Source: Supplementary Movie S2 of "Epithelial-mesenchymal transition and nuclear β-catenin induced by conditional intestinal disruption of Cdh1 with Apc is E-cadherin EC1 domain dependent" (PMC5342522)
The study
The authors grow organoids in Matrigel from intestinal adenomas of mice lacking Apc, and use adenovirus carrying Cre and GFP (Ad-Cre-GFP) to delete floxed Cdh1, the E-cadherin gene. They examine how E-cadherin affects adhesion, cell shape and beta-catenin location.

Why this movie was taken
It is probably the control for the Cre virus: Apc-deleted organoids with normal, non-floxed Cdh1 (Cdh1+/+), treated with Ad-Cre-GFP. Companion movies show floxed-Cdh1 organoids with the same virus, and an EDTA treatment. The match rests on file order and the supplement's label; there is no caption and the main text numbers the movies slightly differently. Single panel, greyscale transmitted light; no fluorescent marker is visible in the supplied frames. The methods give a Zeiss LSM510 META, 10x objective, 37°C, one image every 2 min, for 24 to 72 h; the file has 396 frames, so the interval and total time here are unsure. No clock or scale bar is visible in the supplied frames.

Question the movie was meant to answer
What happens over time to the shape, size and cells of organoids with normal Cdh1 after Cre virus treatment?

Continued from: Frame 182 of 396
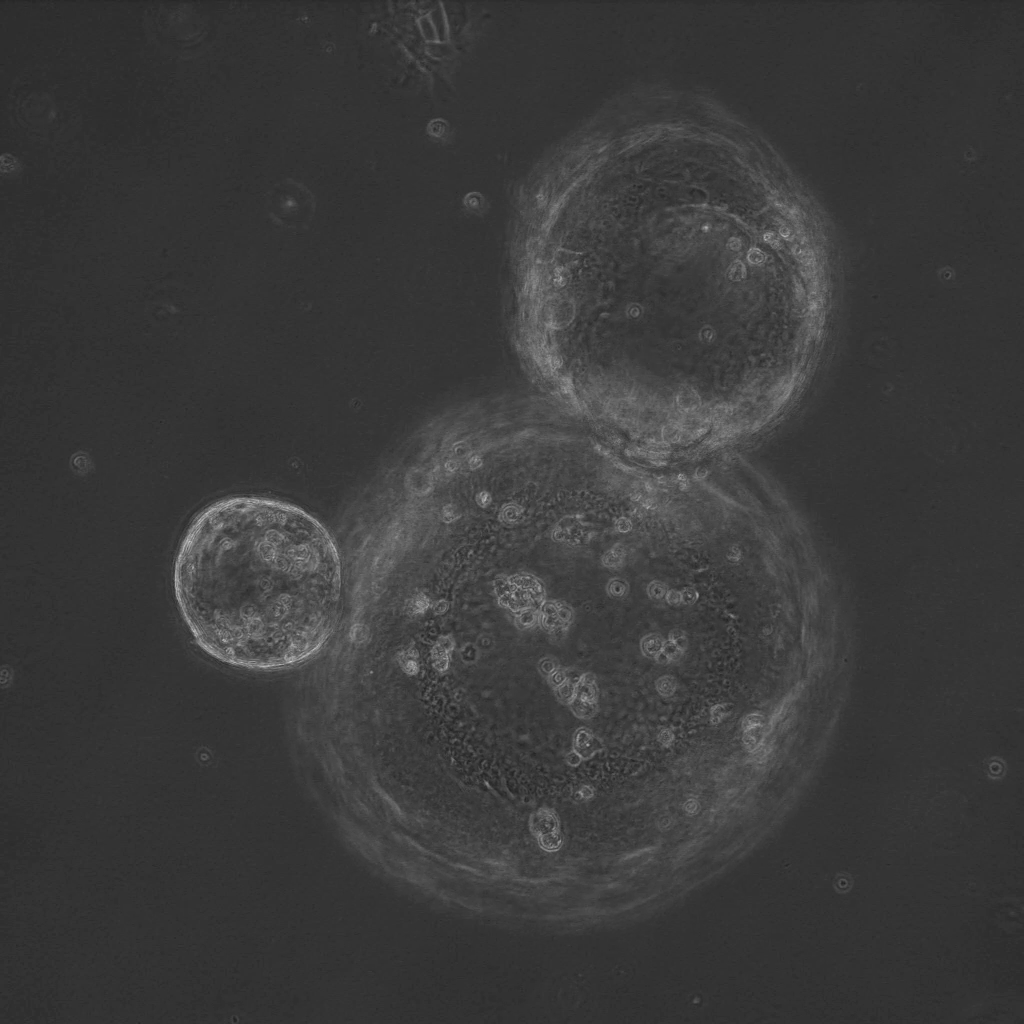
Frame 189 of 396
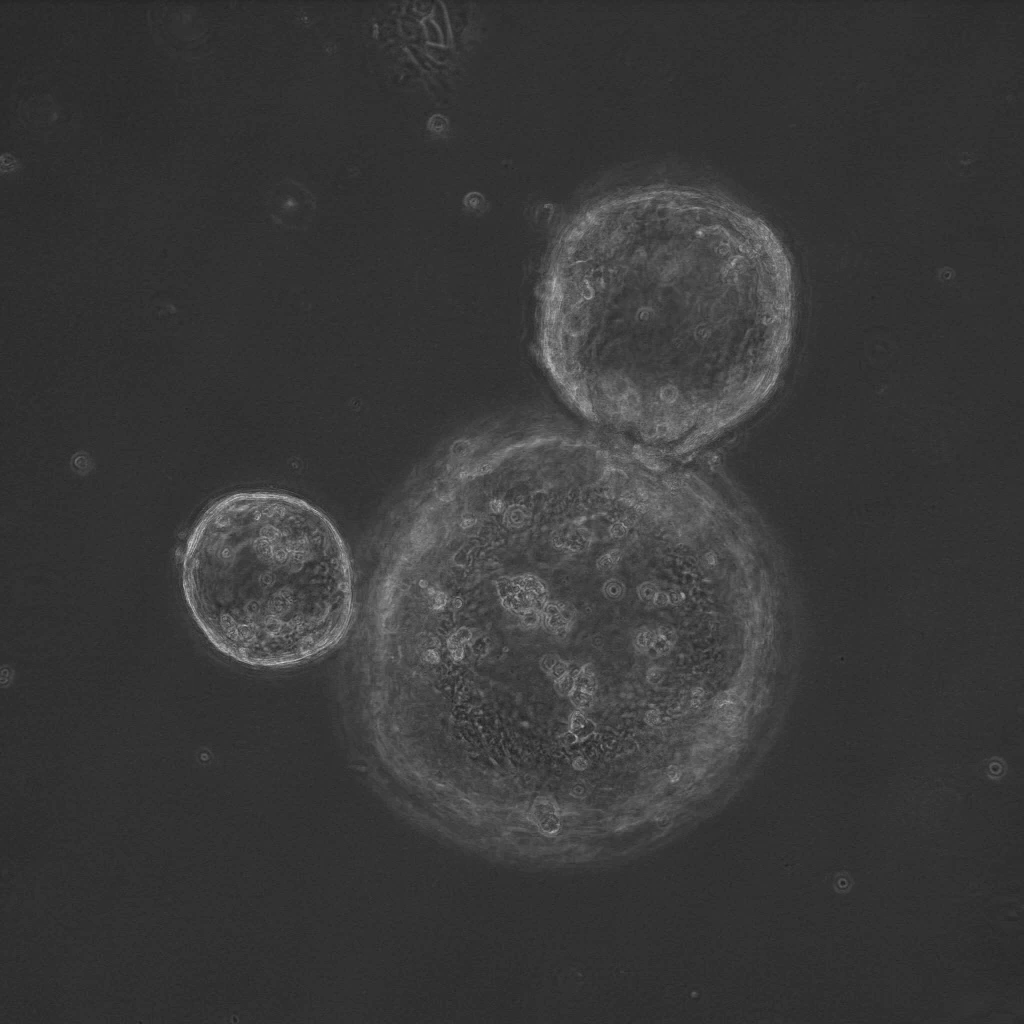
The two larger cysts vent in close succession, most plausibly as pressurised lumen fluid escapes through local breaches. The upper cyst goes first, narrowing by about a fifth over two frame steps and then holding size, which would cost nearly half its volume if depth followed. The largest stays near full size until the upper has settled, then, two to four frames later, narrows by about a sixth, or roughly two-fifths of its volume, and may still be emptying.

Two touching cysts venting within a few frames of each other may not be chance. The upper's recoil could remove support from, or tug on, the largest wall at their contact and tip an already stretched sheet into rupture. A shared disturbance with a delay, coincidence, or virus-related damage cannot be excluded.

Both epithelia recoil as continuous sheets, without scattering cells, so adhesion persists. The upper regains its taper toward its neighbour, suggesting that their contact tethers the slack wall. In the largest, peripheral clumps move inward with the wall while central ones barely shift, so the former are probably wall-attached.

The small cyst keeps its volume but follows the retreating largest wall, as expected if compressed gel springs back. The upper cyst's second large collapse reveals a repeated fill-and-vent cycle.

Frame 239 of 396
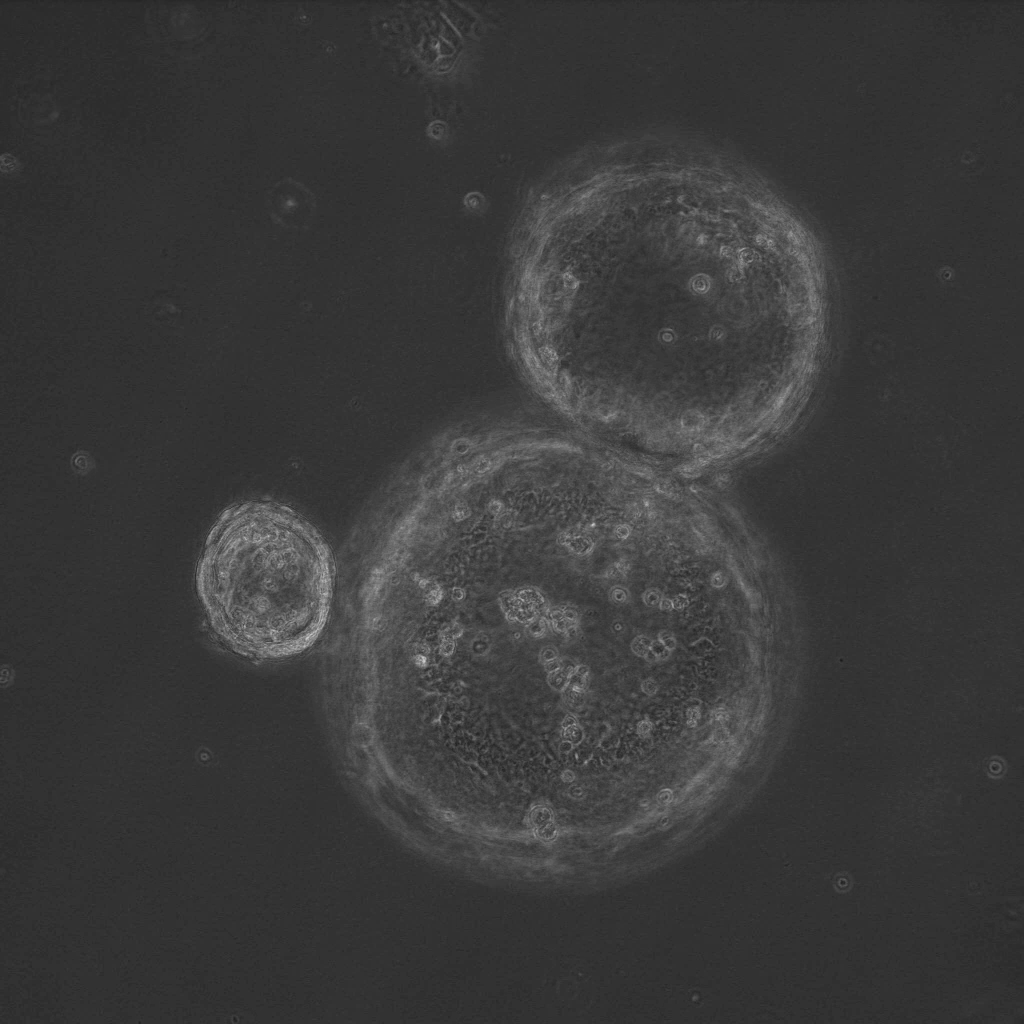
The small cyst now vents for a second time while its larger neighbours refill, so all three organoids have collapsed at least once and two have repeated the cycle. The small epithelium stays full until frame 208, then shrinks mostly within two frame steps and ends near four-fifths of its width, losing roughly two-fifths of its volume if its depth followed. Its wall looks thicker and wrinkled, as expected when a stretched sheet goes slack and its cells become taller. It becomes somewhat more regular afterward but barely refills, so resealing is not yet shown.

The upper cyst widens steadily by nearly a quarter and loses its taper, which again indicates a closed breach and continued fluid entry. The largest had essentially finished emptying; it pauses, then regains about 7% in width.

The small cyst collapses alone, while both neighbours fill, which favours a local failure under pressure over a disturbance common to the whole gel. In cholangiocarcinoma organoids, similar inflate-and-collapse cycles have been modelled as rupture of the cell layer once its cells are stretched too far apart (PMC7903752). All three sheets recoil and stretch as units without scattering cells, consistent with retained E-cadherin. A round body that sharpens inside the upper cyst could be shed, or just entering focus.

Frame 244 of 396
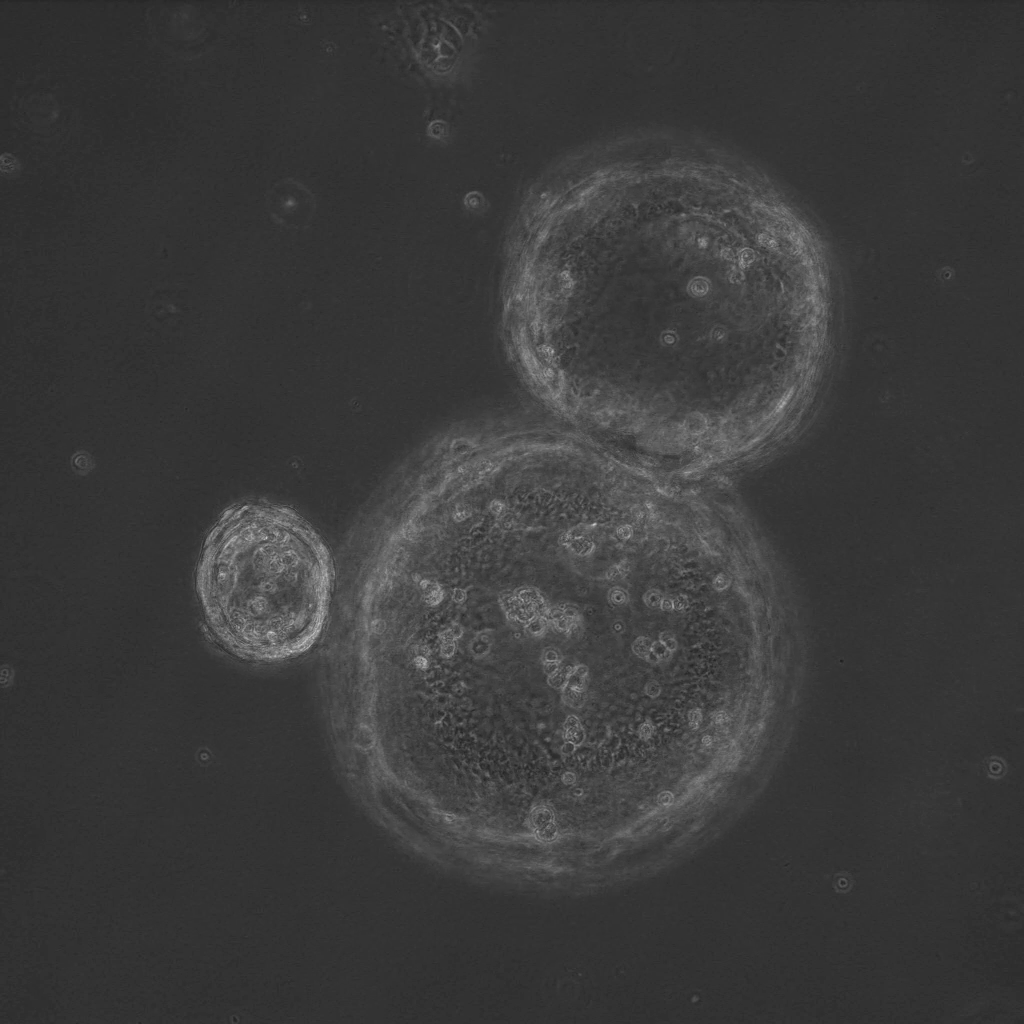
The two larger cysts go on filling slowly. The upper epithelium widens by only about 2%, in line with its earlier refilling rate, and the largest gains even less, close to the limit of what can be measured. Neither vents, so ion-driven fluid entry probably still outpaces leakage across sealed walls.

The small cyst neither shrinks further nor refills. After its second collapse, its thick wall still surrounds a small lumen, and the round bodies inside rearrange and become more distinct while the outer border stays put. They are probably shed cells or debris resettling in the remaining fluid, although a slight focus change could contribute. Resealing remains unproven, because a slow leak could balance fluid entry.

Round bodies in the upper lumen barely move, which argues against strong internal flow. The granular, face-on epithelium of the largest cyst remains continuous, and no sheet visibly loses cells, so cohesion persists as expected with E-cadherin retained.

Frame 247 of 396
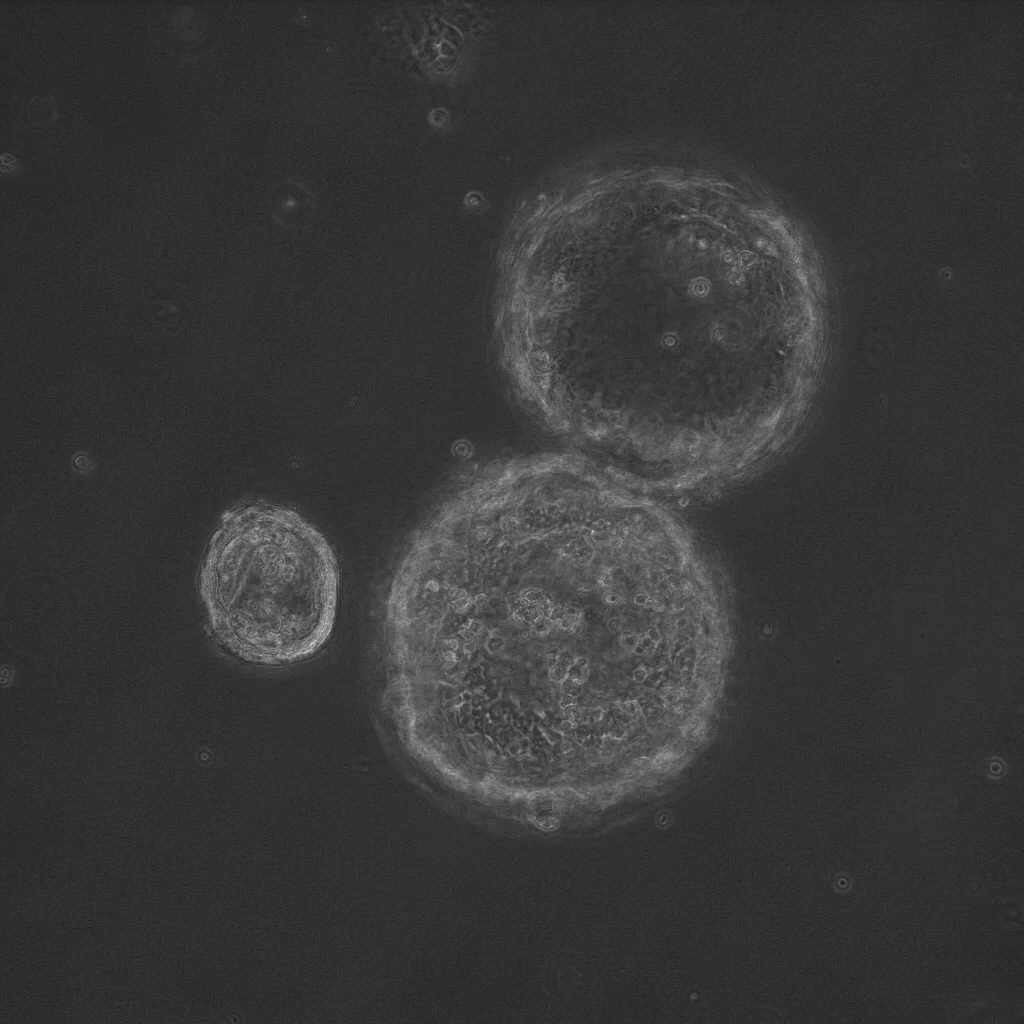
The largest cyst now vents for a second time, so all three organoids have collapsed twice. Its epithelium probably opened a local breach through which pressurised lumen fluid escaped. It narrows by about a quarter over three frame steps, losing more than half its volume if its depth followed. The steps grow larger, so it may still be emptying and the leak may have widened.

The sheet recoils as one closed outline. Its face-on cells crowd into a coarser texture, and creases appear in part of it as tension falls. Peripheral clumps travel inward while the central ones barely move. A few bodies now lie at or outside the rim, but the wall largely retreated past them, so they were probably in gel above or below rather than expelled cells.

The upper cyst stays full and shifts toward its shrinking neighbour, as does the small one slightly, consistent with gel relaxing or tethering. Cells do not scatter, again favouring local rupture over adhesion loss.

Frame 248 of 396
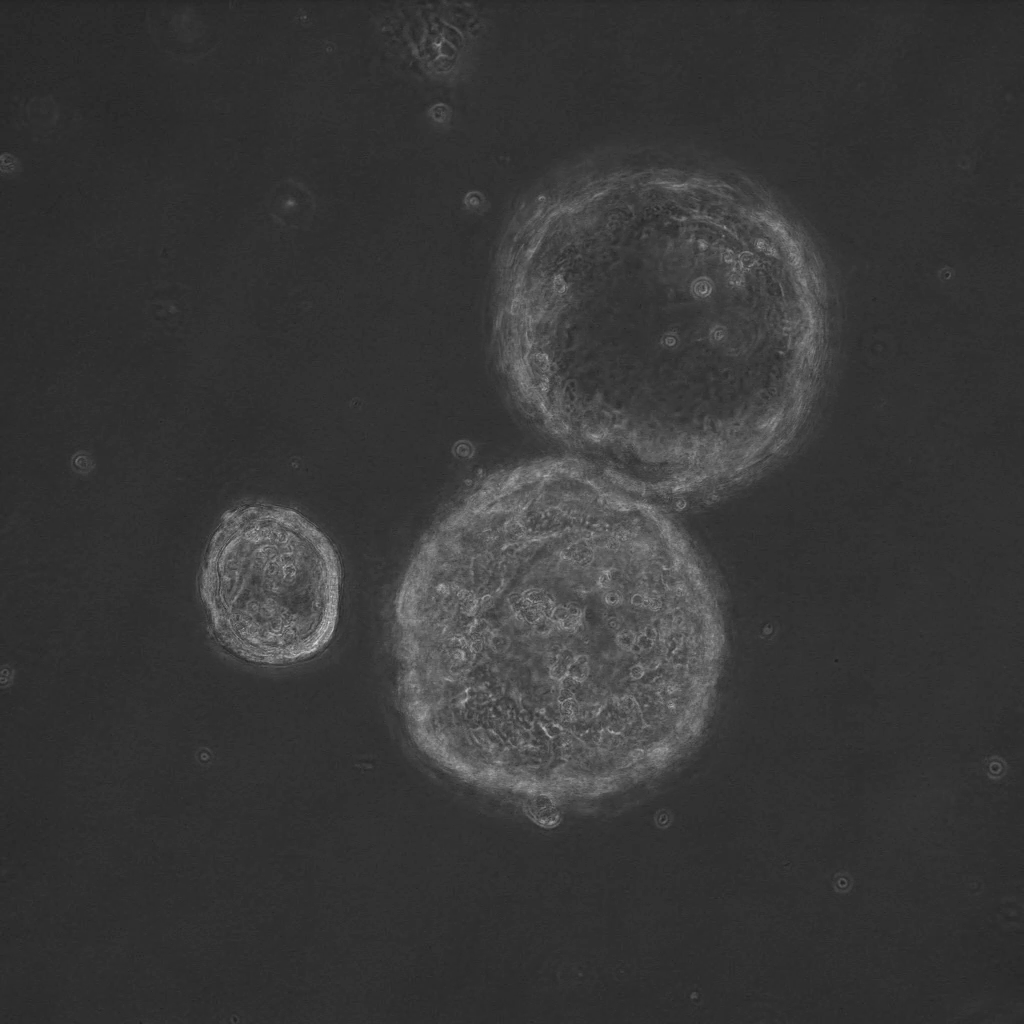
The largest cyst is still emptying, so its breach remained open through this step. The epithelium narrows by roughly another 6–7%, or nearly a fifth of its remaining volume if depth follows. This step looks no larger than the last, so outflow may be easing as pressure and wall tension run down, but one interval cannot establish that.

The sheet is going slack without coming apart. Its upper shoulder straightens toward the contact with the upper cyst, a shallow dent appears in the side facing the small cyst, and creases sharpen among the face-on cells. The contact probably tethers the wall locally while the rest recoils. Clumps near the rim again travel inward while central ones stay put. The cell cluster at the far edge holds its position as the wall withdraws, leaving it mostly outside; this looks like exposure rather than expulsion.

The other two cysts keep their volume. A body sharpening in the upper lumen probably moved into focus. No cells scatter, so cohesion persists.

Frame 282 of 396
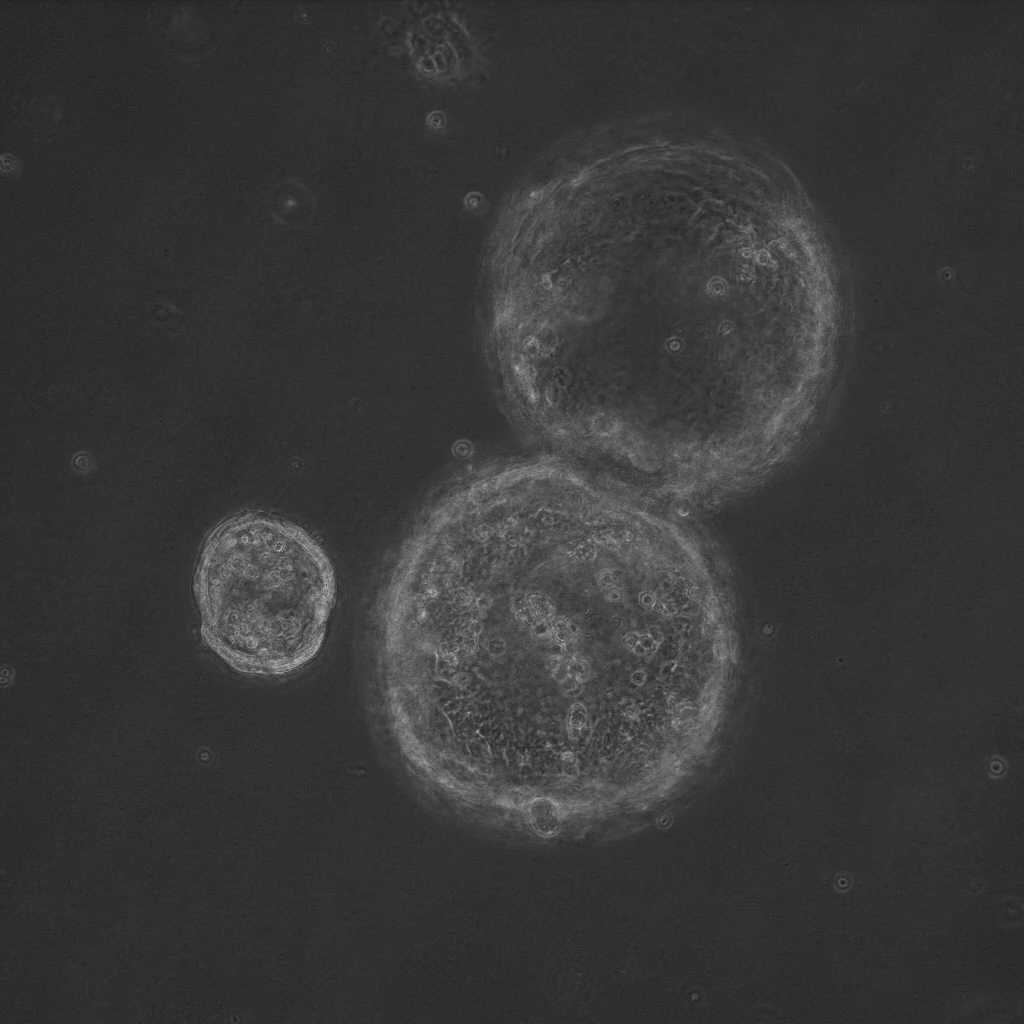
The largest cyst has resealed and begun a third filling phase. Its emptying was essentially over at the start of this interval, as almost no further shrinkage follows; the epithelium then widens steadily by about a tenth, perhaps a third more volume, though still far below its size before venting. Returning pressure pulls the slack sheet taut: the diagonal crease among the face-on cells fades, and the dent facing the small cyst rounds out. The shoulder by the upper cyst stays somewhat flattened, consistent with local contact or tethering. The far-edge cluster holds still as the wall advances over it again, supporting exposure rather than expulsion.

The upper cyst keeps filling until the last frame step, widening by somewhat under a tenth to its largest size so far. In that last step it draws in by about 2%, which may be the start of another leak. The small cyst shifts away from its expanding neighbour but gains little, so a slow leak or weak secretion remains possible. An oval body sharpening among the largest cyst's central clumps may be shed or merely entering focus. All sheets remain cohesive.

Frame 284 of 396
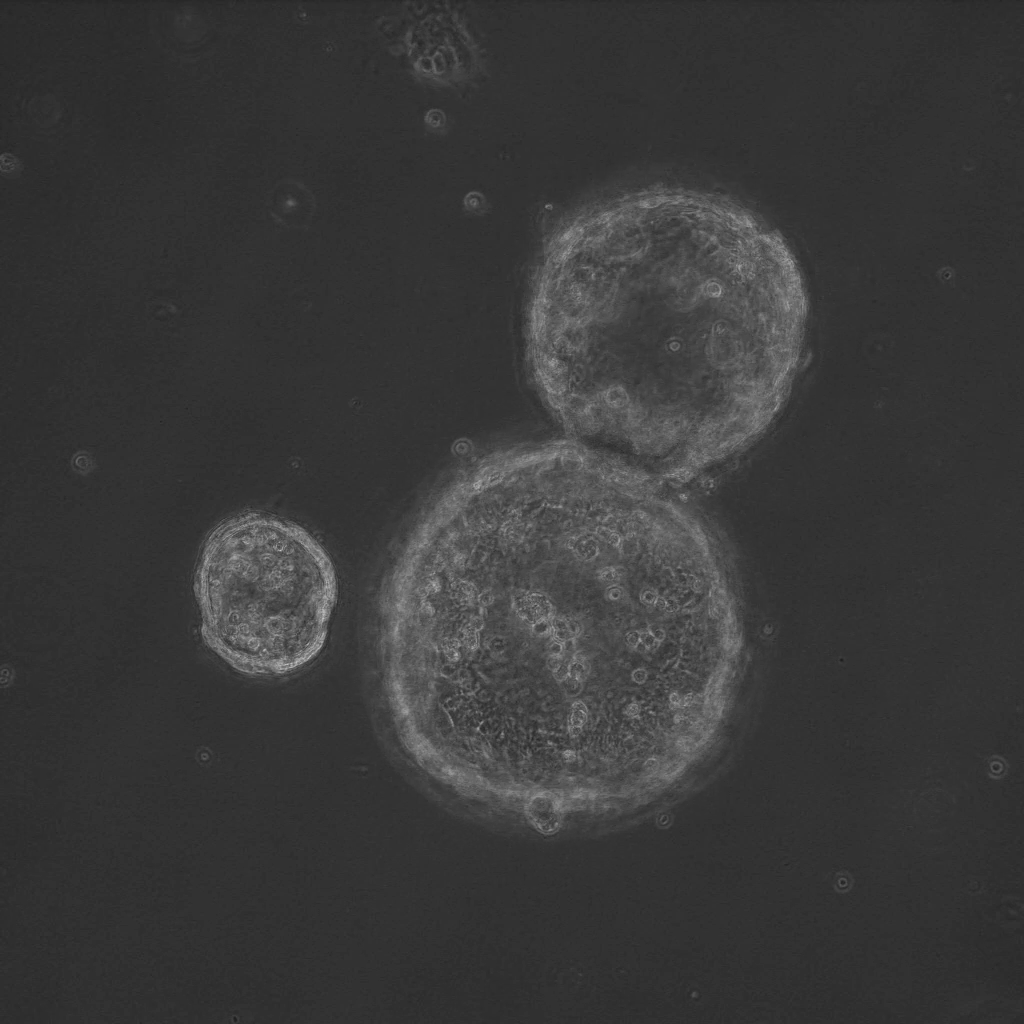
The upper cyst vents for a third time, not counting its small earlier leak, so its epithelium has probably opened another local breach under lumen pressure. It narrows by a little over a fifth across two large frame steps, losing roughly half its volume if its depth followed. Its three large collapses start about 90–100 frames apart, but they do not start at one size: this time the cyst was roughly a tenth or more wider than before either earlier one. A fixed rupture size therefore does not explain the timing. Added or spread cells may let the sheet stretch further, or the weakest site may differ each time.

The sheet recoils as one closed outline, mostly toward its contact with the largest cyst. Bodies near the rim travel inward with it, while a central one holds still. A small body already lay beside that contact, and others come into view as the wall withdraws, so they are probably exposed rather than carried out through a breach.

The largest cyst's flattened shoulder bulges toward the retreating neighbour while its opposite edge stays put, suggesting released compression, a tether pulling it, or both. The small cyst is unchanged. No cells scatter, so adhesion persists.

